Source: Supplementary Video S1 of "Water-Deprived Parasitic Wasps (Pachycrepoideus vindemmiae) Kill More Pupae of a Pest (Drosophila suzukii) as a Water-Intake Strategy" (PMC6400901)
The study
The authors work with Pachycrepoideus vindemmiae, a small parasitic wasp that attacks pupae of the spotted-wing drosophila (Drosophila suzukii). They keep adult females with or without access to water, honey and hosts, and measure lifespan, offspring, host death and behaviour towards hosts.

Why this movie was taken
It is an example from the behavioural assay. Mated females, kept without honey or hosts and with or without drinking water for 4 to 5 days (6-7 days old when tested), were released singly into an arena with 3 D. suzukii pupae and filmed for 30 min. Which water treatment this female had is not stated. Ordinary colour video through a stereomicroscope with a digital camera; no fluorescent markers. The dark winged insect is the wasp; the yellow-brown bodies are fly pupae; the magenta surface is presumably the modelling compound (Play-Doh) in which the pupae were set, anterior spiracles up. The holder could be rotated by hand. Single view, 252 frames; no clock or scale bar, and playback speed is not stated.

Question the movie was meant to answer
How does the female behave on and around a host pupa, and which parts of her body contact it?

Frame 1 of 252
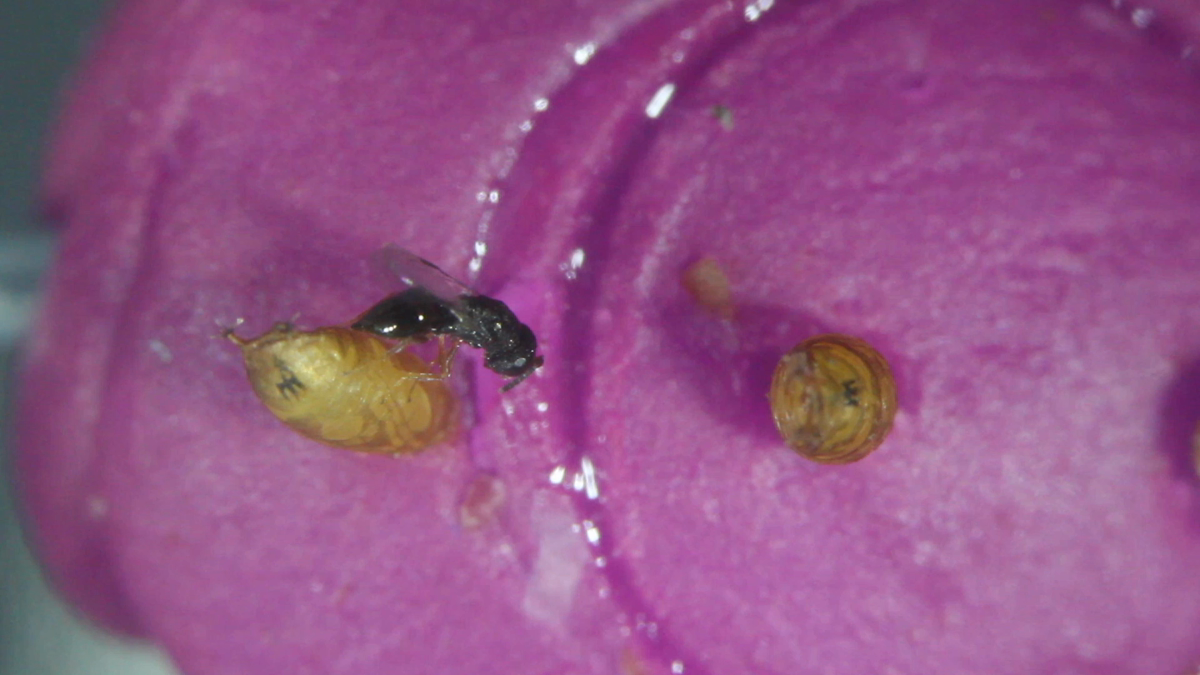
The system is a parasitoid and its host. *P. vindemmiae* is known as a solitary idiobiont ectoparasitoid: a female examines a puparium with her antennae and abdominal tip, drills through its wall with her ovipositor, envenomates the pupa and may lay an egg in the space between puparium and pupa. In this and related wasps, she may also turn round and drink host fluid from the puncture. That meal can supply nutrients for egg maturation, and possibly water, so a female kept without honey or hosts has reason to use a pupa as brood site, food or both. The assay asks which of these behaviours she shows, and whether mouth or ovipositor meets the host.

Here she has already mounted one pupa, gripping the puparium with her legs. Her abdominal tip rests against its wall, while her head and downturned antennae extend past the end opposite the stalked anterior spiracles. The abdomen, not the mouthparts, is therefore engaged, which fits probing, drilling or egg-laying. No ovipositor shaft is resolved, so penetration is unproven. The translucent puparium still shows the dark shed larval mouth hooks, and no dark adult eyes or bristles are evident, so the host is probably a fairly young pupa. A second pupa nearby is unattended.

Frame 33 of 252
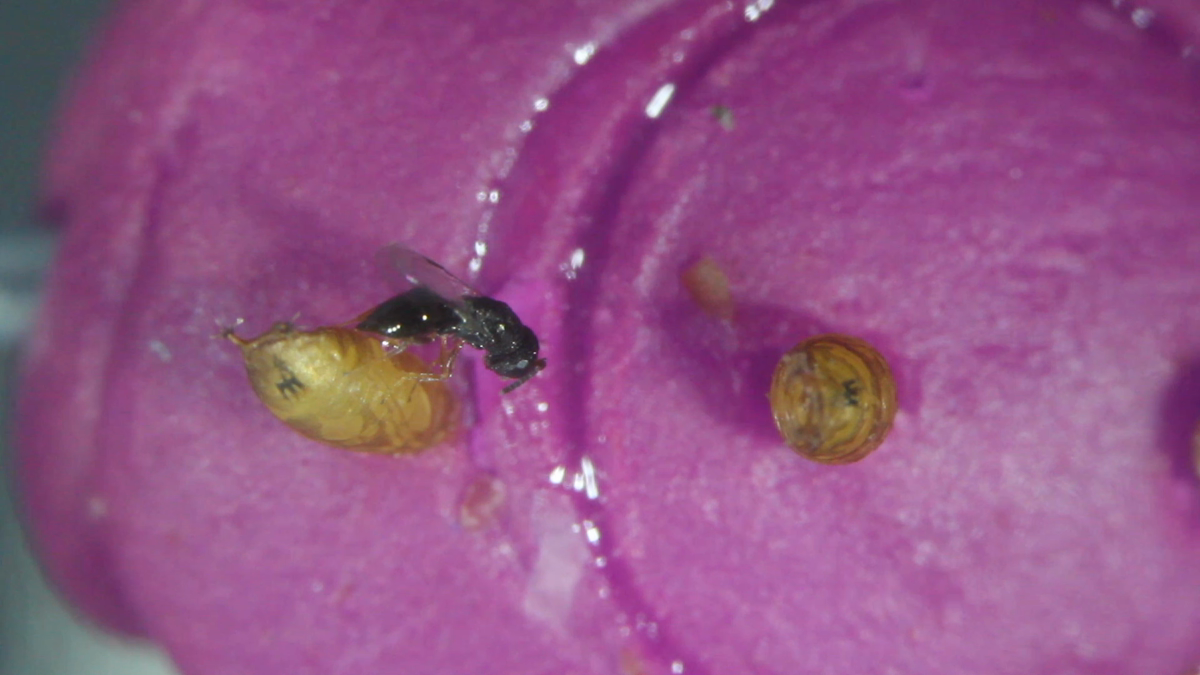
The female's hidden work with her abdomen starts to release fluid from the host. Until frame 30 she holds one spot on the puparium: her legs keep their grip, the rear of her abdomen stays against the wall, and her body creeps very slightly forward with no walking, turning or drumming. At frame 31 a glistening droplet appears on the wall beneath her abdomen, where none showed at frame 30, and by frame 33 the patch it covers is about two and a half times larger.

Such a sudden, swelling drop is best read as haemolymph pushed out through a puncture, so she has probably pierced the wall and reached the pupa, and simple resting becomes unlikely. The fluid could partly be her own, since a related pteromalid secretes fluid along its ovipositor while drilling (PMC10408236). The shaft itself is not in view, and there is no rhythmic pumping of the abdomen that would separate drilling from envenomating or laying. Her head and antennae stay beyond the host's far end, so she has not fed.

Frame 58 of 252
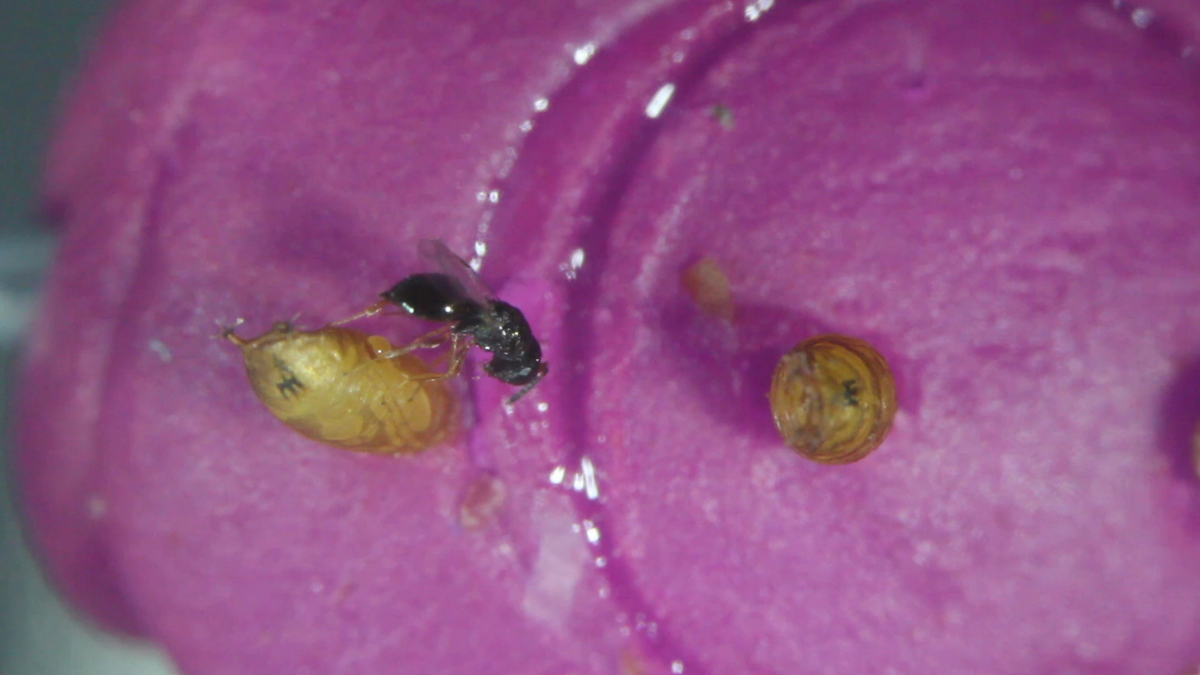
The female pulls her ovipositor out of the host and leaves a drop of fluid standing over the puncture. The drop that began beneath her abdomen keeps swelling until about frame 40, then changes little while she stays anchored to about frame 54, so most of the fluid came out before she let go. From frame 55 her abdomen rises. At frame 57 a thin, needle-like shaft runs from its underside into the top of the drop, and by frame 58 her abdomen is well clear and the needle has left the drop.

This is most simply the ovipositor being withdrawn, which makes a pierced wall very likely. The freed drop is a rounded amber dome with a glint and a dark edge, resting where her underside had been pressed; nothing like it stood there at the start. It is probably mainly host haemolymph, though some wasp secretion may be mixed in. Her head still faces away from it, so she has not fed. Whether she envenomated the pupa or laid an egg cannot be seen.

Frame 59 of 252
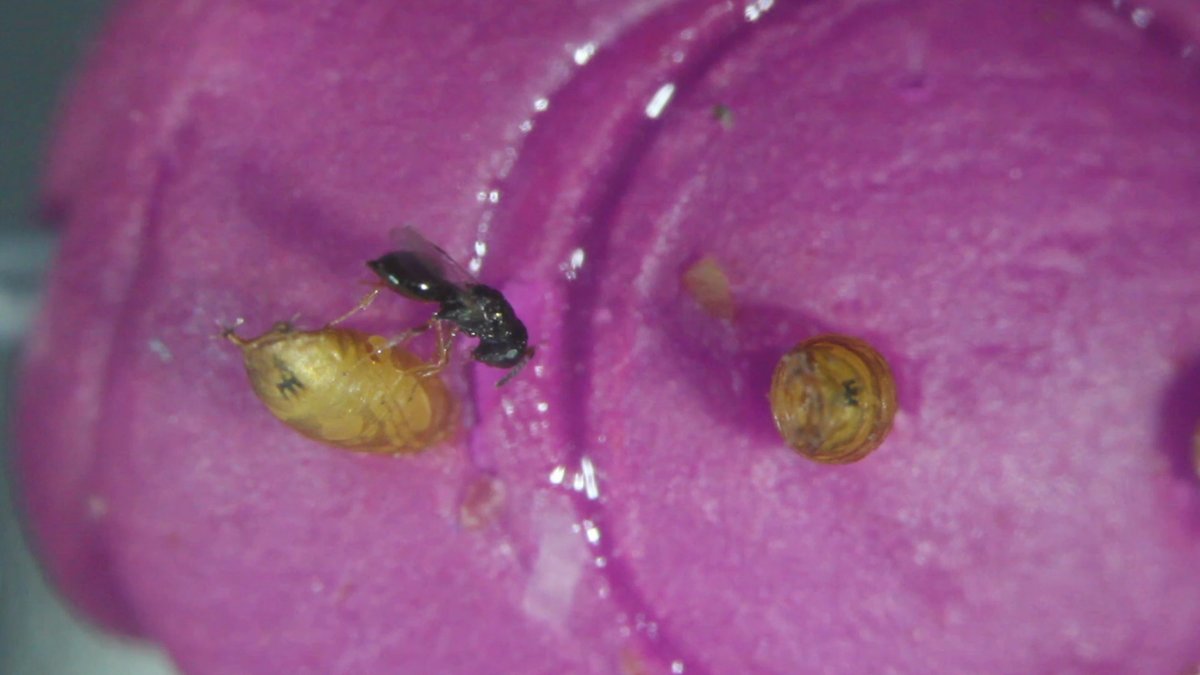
The female keeps freeing herself from the drilling site, rising higher on her legs and backing toward the host's anterior end. Her abdominal tip now points up and away from the puparium, and her head has drawn back slightly toward the host while her feet still grip the wall. A short thin line projects backward beneath her abdomen, probably the freed ovipositor swinging back toward its resting place, though part of a far leg could look the same. Nothing bridges abdomen and host any more, so she is not drilling again at once.

The drop stays on the host as she moves off, so it belongs to the puparium and not to her body. Its smooth dome and glint fit haemolymph held by surface tension over the puncture, and it has not visibly grown since she withdrew, so any further leak is slow. Backing up could be the start of bringing her mouth to it, as host-feeding parasitoids do, but her mouthparts have not touched it.

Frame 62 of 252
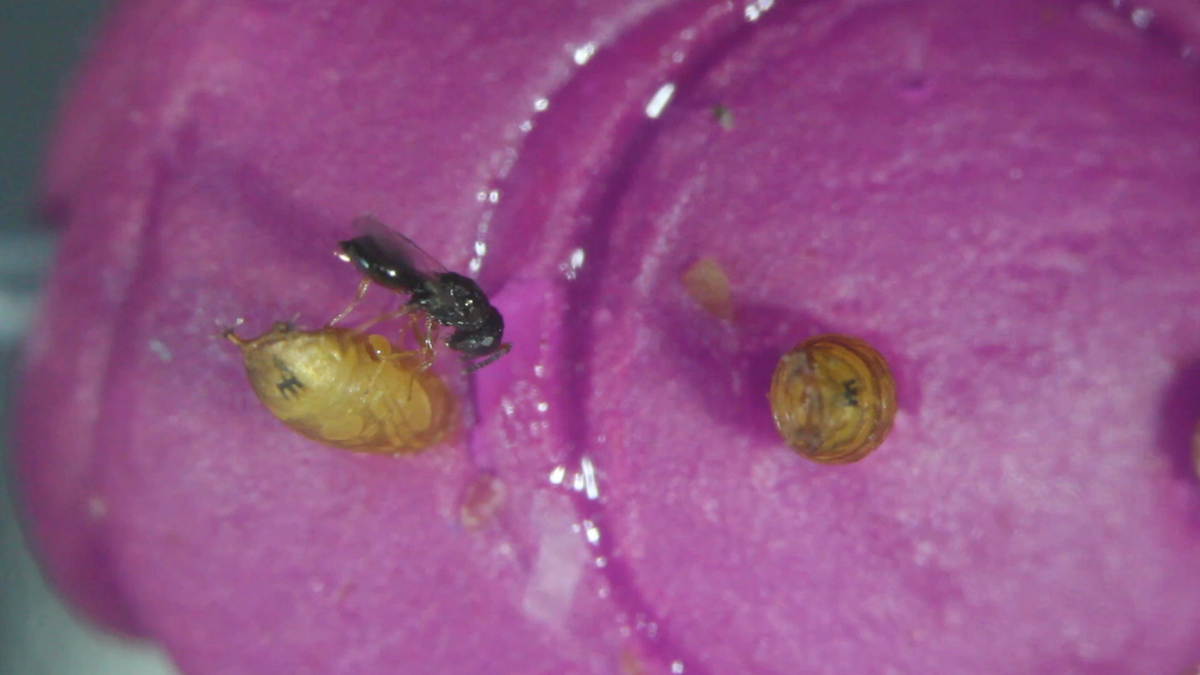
The female keeps drawing back along the same host in a smooth retreat that brings her head closer to the drop. Her thorax and head shift toward the host's anterior end while the visible hind foot stays planted. She is therefore moving at least partly by swinging her body back over her legs, not by walking away. Her abdomen stays raised and free, and the thin line beneath it, probably her ovipositor, is last seen at frame 61 and gone by frame 62, as expected if the shaft has folded back to rest.

Her head now sits nearer the puparium's rear end, with the antennae angled down and back toward the host. Keeping her footing while backing would let her bring antennae and mouth to the site her ovipositor has just left, which strengthens the case for an approach to feed. She could also be inspecting the site or repositioning to drill again. The drop remains domed and looks more exposed as her legs shift, without visible growth. Neither antennae nor mouthparts visibly touch it yet.

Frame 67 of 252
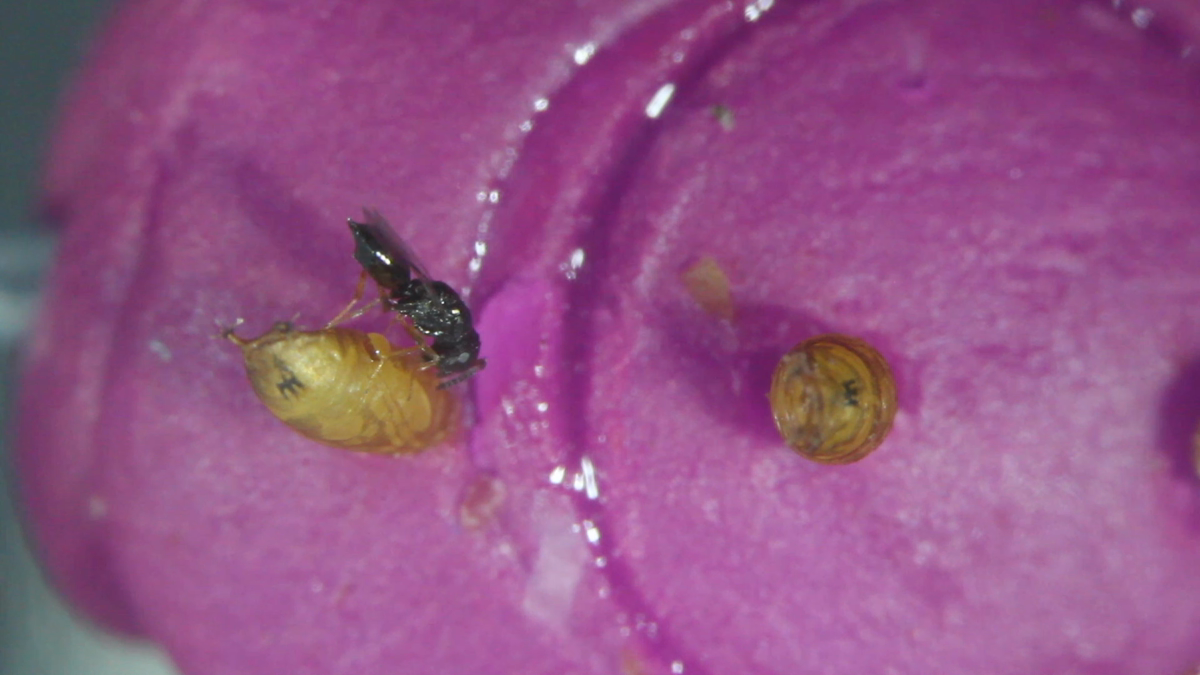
The female now tips head-down over the puncture region, bringing her sensory and feeding end toward the host. From frame 62 to 65 her body pivots steeper over a hind foot that stays planted. By frame 67 her head is lower and farther back, beside the rear part of the puparium, with her antennae curled down close to its wall. Her abdomen points up and away, so another drilling attempt right now is unlikely.

The steeper posture strengthens the reading of an approach to feed, since it lowers the mouthparts as well as the antennae. Antennal inspection is still possible, because parasitoid antennae carry touch and chemical receptors that could detect leaked host fluid. Her head remains just to the rear of the bead, and neither contact with it nor drinking is visible. The bead keeps about the same size, which suggests that any leak is slow or has stopped, and that she has not yet taken a noticeable amount.

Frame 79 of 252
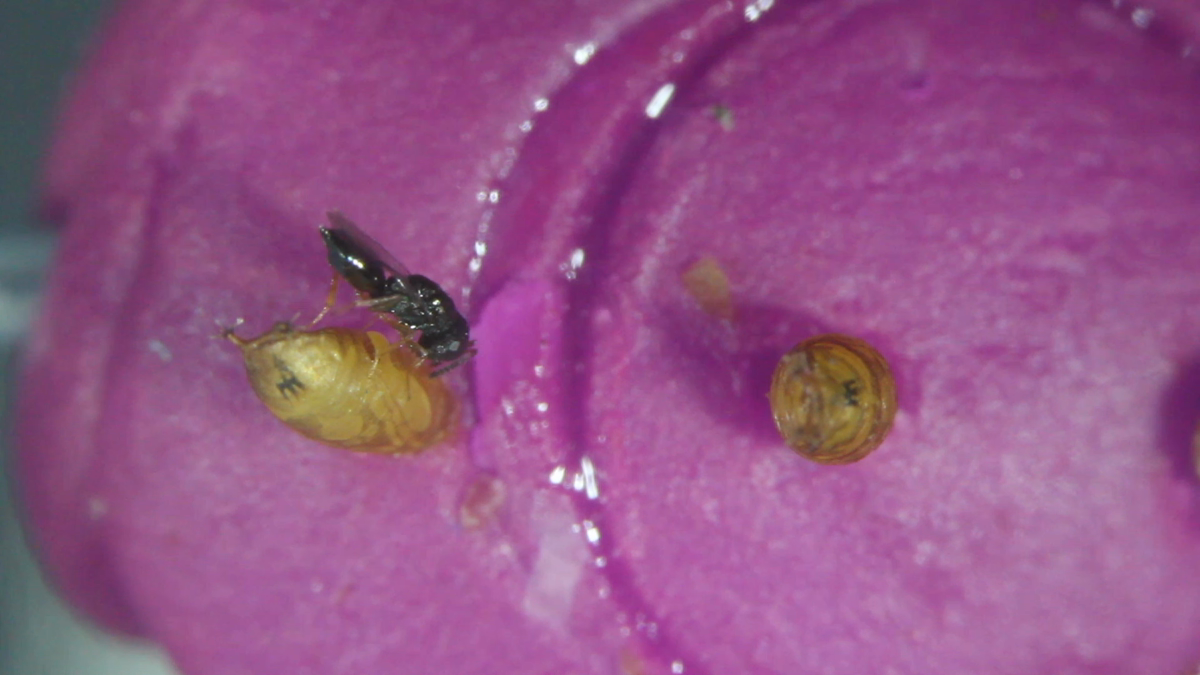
The female searches back and forth over the rear of the puparium before withdrawing toward the puncture region, so her approach is not a direct move to drink. Until about frame 71 she reaches farther down and rearward, carrying her head past the bead rather than onto it. She then reverses, and by frame 79 her head and thorax have drawn back toward the host's anterior end, with her body less steep and her abdomen still raised and free. Her antennae change angle near the wall throughout, which fits touch and chemical sampling, though their contact with the surface is not resolved.

This makes the head-down dip I read as an approach to feed look more like inspection, perhaps to relocate the wound. The later retreat keeps feeding possible, since it again shortens the distance from mouth to bead. The bead stays domed and about the same size, so there is no sign of drinking or of a strong leak.

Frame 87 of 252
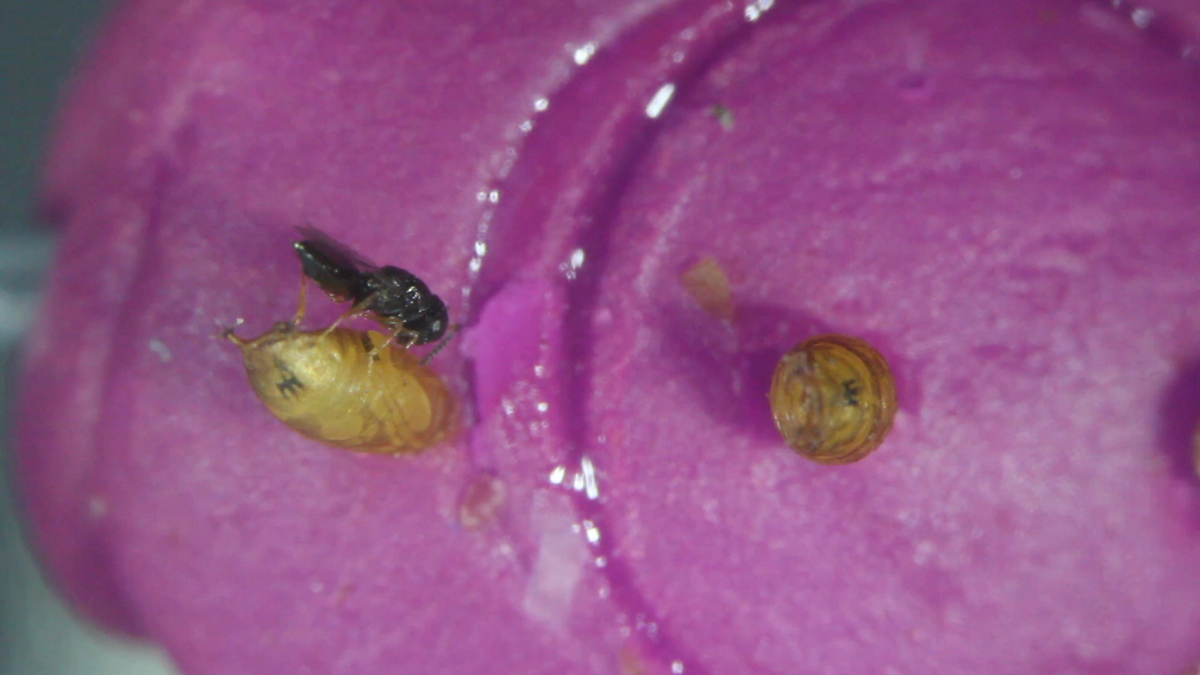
The female keeps backing toward the puncture region in small steps while still sampling with her antennae, so feeding looks closer but has not visibly begun. Over this interval her head and thorax shift toward the host's anterior end and her body becomes flatter, which places the underside of her head over the wall just behind the bead. One antenna swings out well clear of the host around frame 82, then both return to the surface by frame 84. That brief sweep fits alternating inspection of the host and its surroundings, though it could also be a simple change of posture.

Her abdomen sinks as she levels out, but its tip stays free, so she has not resumed drilling. The retreat strengthens the idea that she is aligning her mouth with the wound left by her ovipositor. Her forelegs and head now crowd the bead, and mouthpart contact is not resolved, so neither drinking nor any loss of fluid can be claimed.

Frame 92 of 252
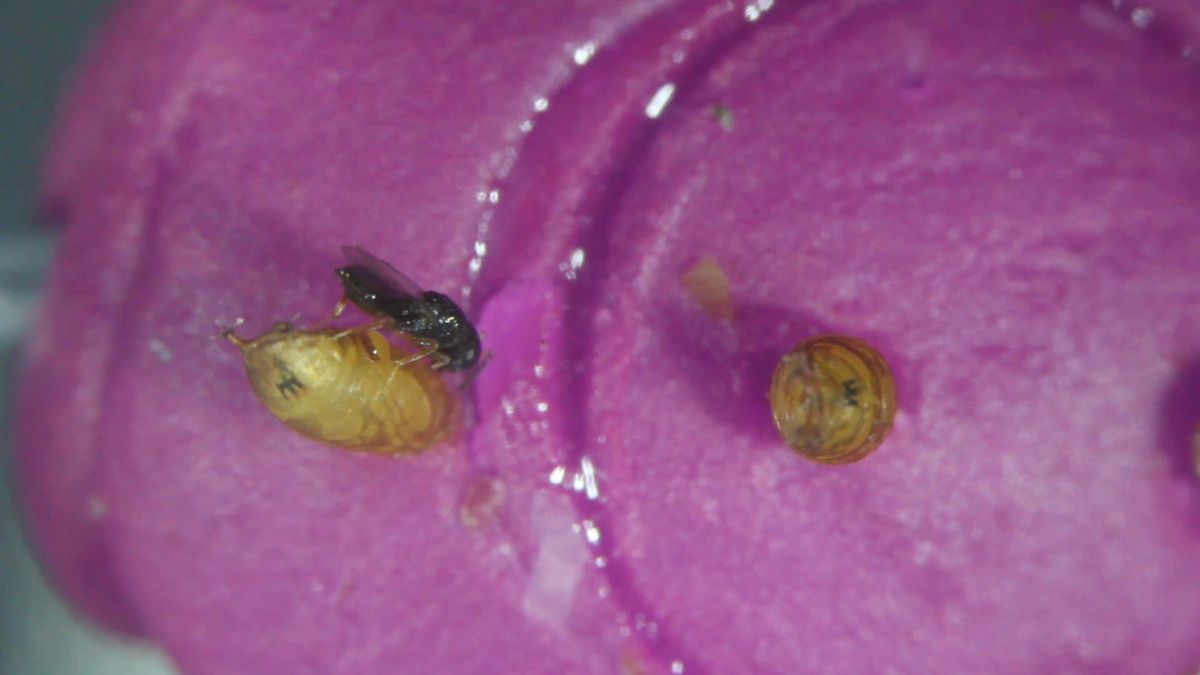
The female reverses again and moves toward the host's rear, carrying her mouth away from the suspected wound instead of settling to drink. From frame 88 her head and thorax advance past the drop and dip beside the rear of the puparium. The near foot that stood against the drop steps rearward by frame 91, while her hind leg stretches out behind her, so she is stepping forward this time and not just leaning. Her antennae reach beyond the host toward the modelling compound around frame 90, then fold down again, which fits sampling both the host's rear margin and the surface next to it.

This second reversal weakens my earlier reading that she was aligning her mouth with the wound. Local search is now the better description, perhaps to relocate the puncture by touch and smell, though she could be starting to leave or choosing a new drilling site. As her legs clear it, the drop is exposed again and still glistens, but its amber dome looks a little narrower than before. It may be settling onto the wall or drying, since no drinking has been seen. Her abdominal tip remains free, so neither feeding nor renewed drilling is seen.

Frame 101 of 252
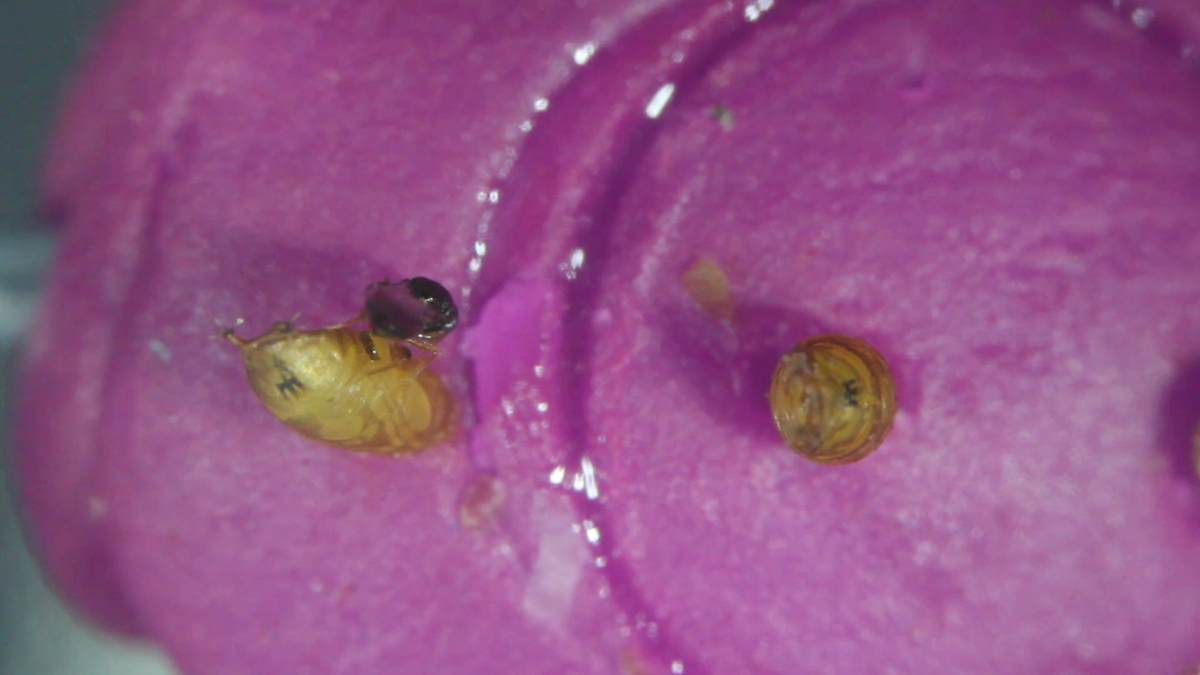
The female stops ranging along the host and turns on the spot above the suspected wound. From frame 93 to 95 her head lifts away from the host's rear margin and her body levels. Through frame 101 she swings round until her long axis is strongly foreshortened, with abdomen and thorax bunched together while her legs keep hold of the puparium. Her apparent shortening therefore reflects a change of heading, not contraction.

Turning here supports local search over departure. In host-feeding parasitoids, turning round brings the mouth to the hole the ovipositor has left, but a female also turns to choose a new drilling angle, so both remain possible. Her head is no longer clearly outlined, and neither mouthpart contact nor a resting abdominal tip can be confirmed. By frame 98 the drop has a flatter, narrower dome and a broader dark strip beside it, as if the fluid is slumping along the wall. The host itself stays still, so the drop has probably changed shape, although her dark body reflected in it could deepen the strip. The second dark patch that appears behind it by frame 101 continues into one of her legs, so it is not a new leak.

